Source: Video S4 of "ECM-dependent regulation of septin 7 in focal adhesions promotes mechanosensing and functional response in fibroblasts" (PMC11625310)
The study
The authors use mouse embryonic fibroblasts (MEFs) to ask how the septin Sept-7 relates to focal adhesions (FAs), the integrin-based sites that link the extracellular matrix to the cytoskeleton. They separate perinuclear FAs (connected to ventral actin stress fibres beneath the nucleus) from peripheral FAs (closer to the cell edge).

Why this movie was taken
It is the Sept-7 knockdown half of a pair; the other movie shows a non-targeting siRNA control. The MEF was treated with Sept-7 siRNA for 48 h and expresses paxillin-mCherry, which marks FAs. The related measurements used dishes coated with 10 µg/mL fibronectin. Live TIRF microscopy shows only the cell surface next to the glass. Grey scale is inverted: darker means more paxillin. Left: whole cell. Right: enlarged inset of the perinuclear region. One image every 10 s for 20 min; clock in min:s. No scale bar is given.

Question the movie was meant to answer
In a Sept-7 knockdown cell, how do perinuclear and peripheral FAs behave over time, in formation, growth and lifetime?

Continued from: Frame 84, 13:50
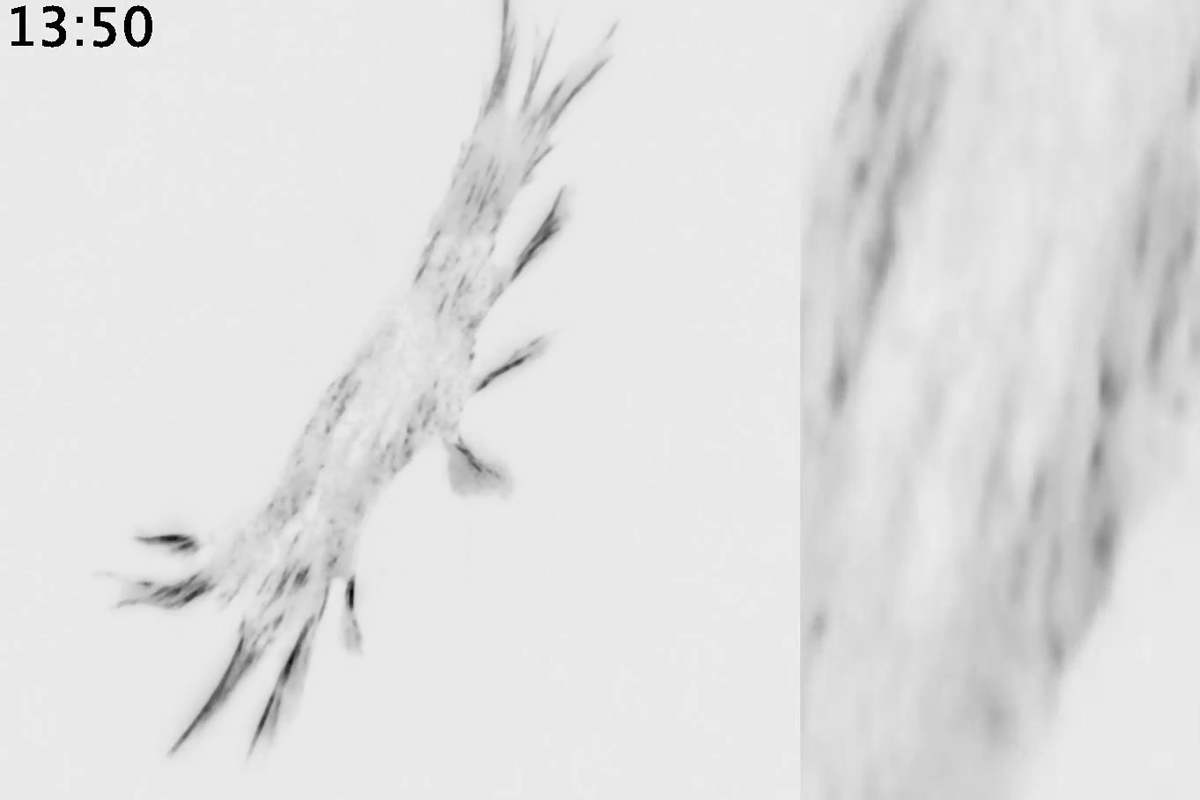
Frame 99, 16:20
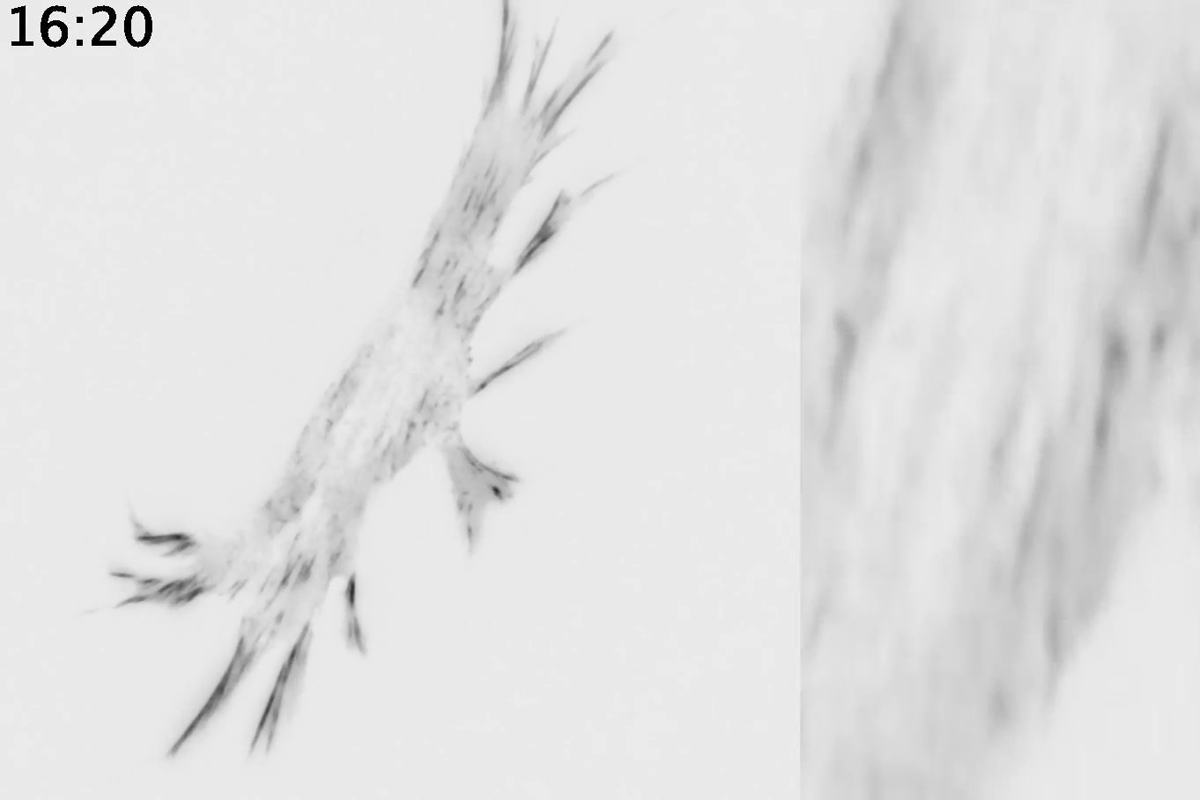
The knockdown cell now consolidates its new protrusions while losing paxillin from many adhesions under its body. The short extension's broad sheet reshapes after about 15:00 into a fork with two points and inward-curved edges; a dense adhesion forms near one point, while the other begins to lengthen with only a small one. This other point follows the faint thread left when the first fan withdrew, so the old track may be guiding it. Tension probably draws in the unsupported edge between the points. The sheet near the lower end likewise narrows to a paxillin-rich tip. The long side extension stays extended, and its upper neighbour sends out a thin new streak.

Beneath the body, the row of three foci breaks up unevenly. The lowest slides along the flank toward the base of the short extension as it fades. The uppermost strengthens until about 15:00 and then pales, but it and the middle one remain, joined into one elongated adhesion. Above them a slim streak lengthens along the cell's axis, and in the interior another slender streak also lengthens, without becoming denser. Along the opposite flank, the upper streaks blur and one spot elongates but weakens. Peripheral adhesions stay dense, so bleaching alone is unlikely, though slight membrane lift could contribute. Perinuclear adhesions can therefore elongate after knockdown, but they stay faint.

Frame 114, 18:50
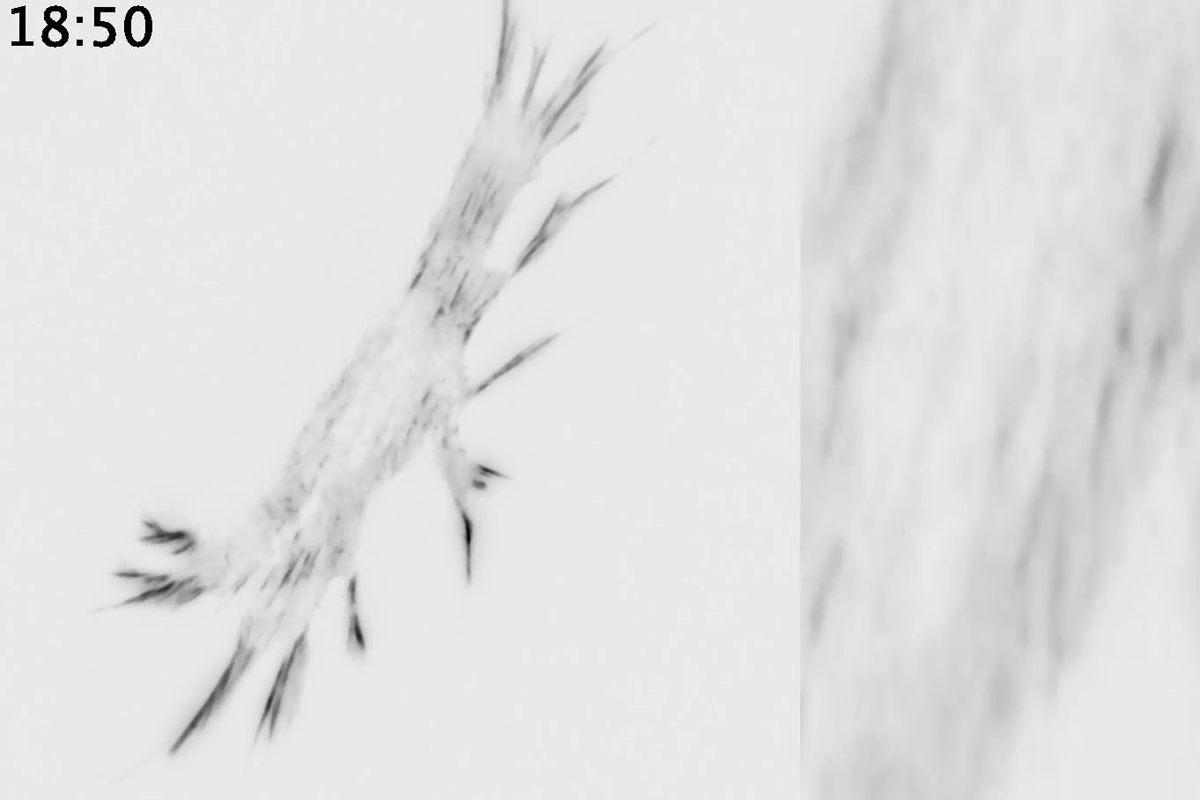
The knockdown cell resolves its forked extension by strengthening and lengthening one arm while pulling in the membrane between the two points. Paxillin builds up steadily at the previously faint point, which already holds an elongated adhesion by 17:10 and keeps gaining after that, while the arm's tip advances until about 18:00 and its sheet narrows to a stalk. The other point keeps its paxillin but draws it into two compact adhesions, so tension has probably begun to concentrate along the longer, better-anchored arm. The process near the lower end likewise gathers paxillin at its tip. Above the long side extension, which has stalled, its neighbour builds paxillin along its new outer streak while the older inner adhesion thins.

Beneath the body, turnover stays uneven. On the flank bearing the extensions, the adhesion formed by the two surviving foci separates again into a compact spot and a paler streak, while the streak above it shortens and sharpens. The main opposite-flank adhesion pales. Farther down that flank, where an earlier spot had dimmed, a slender streak becomes clear again from about 17:30. Paxillin is therefore still being recruited to perinuclear sites after knockdown, while the centre stays sparse.

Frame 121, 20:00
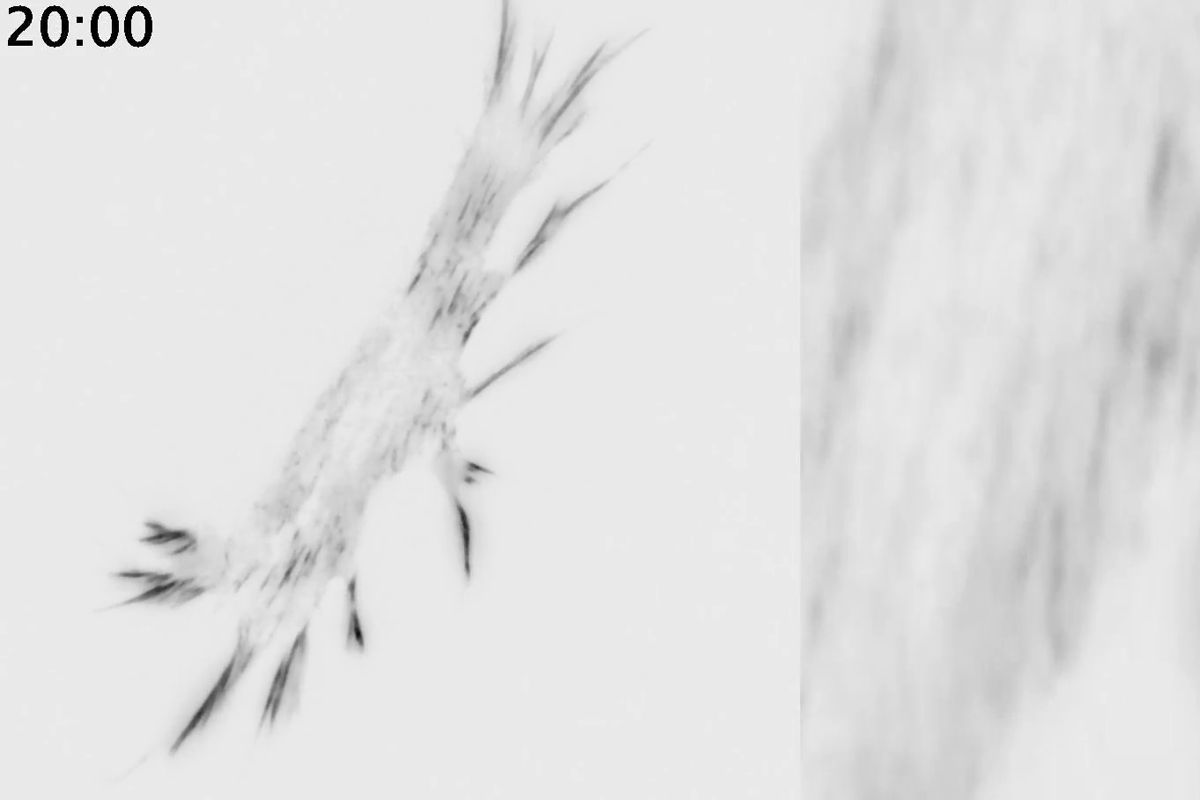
The knockdown cell ends the movie still exchanging small adhesions beneath its body while its larger peripheral grips hold. On the flank bearing the extensions, the sharp streak pales and broadens, and the long streak below it fades. A compact spot between them, present since well before this interval, gains a little paxillin until about 19:50, and a slender streak in the lower interior sharpens slightly. Assembly and disassembly thus run side by side, probably with local differences in stress-fibre tension. The slender streak low on the opposite flank fades again.

At the periphery, the weaker arm of the fork loses more than half its peak paxillin and draws in slightly, while the better-anchored arm keeps its elongated adhesion. The fine upper tips pull back a little. In the body toward the upper end, by contrast, short aligned adhesions are denser than at any earlier time.

Over 20 minutes, this Sept-7-depleted cell formed and kept some perinuclear adhesions: a few sites along the flanks stayed occupied for many minutes, and some elongated. Most remained faint, and the two original central ones were not replaced by adhesions of comparable density. Many peripheral adhesions persisted. Whether knockdown causes this pattern needs the control.

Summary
Focal adhesions couple fibronectin-bound integrins to actin; in other cells, their lasting growth depends on myosin activity and a stress-fibre template (PMC3726642). This Sept-7-depleted cell begins with long adhesions at both ends and in its side processes, plus two slim adhesions beneath its body. By 03:10 it withdraws the long side extension, drawing that adhesion inward, and a first thin sheet on the short extension is collapsing. The slim interior adhesions fade roughly in place and are nearly gone by 08:50, as the flank adhesion splits. From about 10:30, small paxillin foci assemble along both flanks, and three line up by 13:50. The side processes protrude again: the long one re-extends, and from 12:10 the short one spreads a broad sheet. By 16:20 one of the three foci has faded while the other two join and then slowly pale, and the sheet becomes a fork, one arm of which gains a dense, long adhesion by about 17:10. At 20:00 the inset region holds mostly faint, small adhesions, while robust ones remain in the processes.

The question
The movie answers partly. Perinuclear adhesions still form after knockdown (10:30 to 13:50). Some foci slide away or fade within minutes, but others along the flanks stay occupied to the end and some elongate (16:20, 18:50), so lifetime is not uniformly short; what they lack is density. The two original ones last at least about eight minutes (00:00, 03:10, 08:50); their formation was not seen, so their full lifetimes are unknown, and no comparable adhesions replace them. Peripheral adhesions slide, split, regrow and strengthen, and several sites at the ends stay occupied throughout.

The control movie shows a broader cell whose boxed perinuclear region is filled with parallel streaks, at least one of which can be followed for all 20 minutes. Counted the same way in boxes of similar image size, the control starts with about 32 distinct adhesions there and this cell with about 11; at the end the counts are about 17 and 7. The pair therefore fits fewer perinuclear adhesions after knockdown, with peripheral adhesion largely retained. It does not show a clear difference in lifetime. There is one cell per condition, display scaling may differ, there is no scale bar, and the control's overall signal falls by about 40% against about 16% here, so cause cannot be assigned from these two movies.

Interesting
1. The second sheet survives as a fork, whereas the first collapses, although both formed dense adhesions at their points (03:10, 13:50, 20:00). Corner grip alone therefore does not decide whether a protrusion persists; the timing of contractile pull may matter more. Moderately sure of the contrast, less of the cause. Test: image actin, myosin and paxillin together, and release single corner adhesions by laser.

2. Regrowth may follow old tracks. The long side extension retracts, stalls near 11:20, then regrows beside its thin trace, and the surviving arm of the fork grows along the faint thread left when the first fan withdrew (04:40, 16:20, 18:50). A retraction fibre may guide re-extension. Fairly sure of the match for the fork arm, less of guidance. Test: cut the fibre before regrowth, and label membrane and active integrin.

3. Short, aligned ventral adhesions become more conspicuous in the body toward the upper end by 20:00, while the inset region pales, so bleaching is not the reason. Adhesion assembly may be favoured away from the nucleus, or the membrane there may lie slightly farther from the glass. Low confidence in the cause. Test: map adhesions relative to a nuclear marker, with actin and a membrane TIRF reference, in control, knockdown and siRNA-resistant Sept-7 rescue cells.

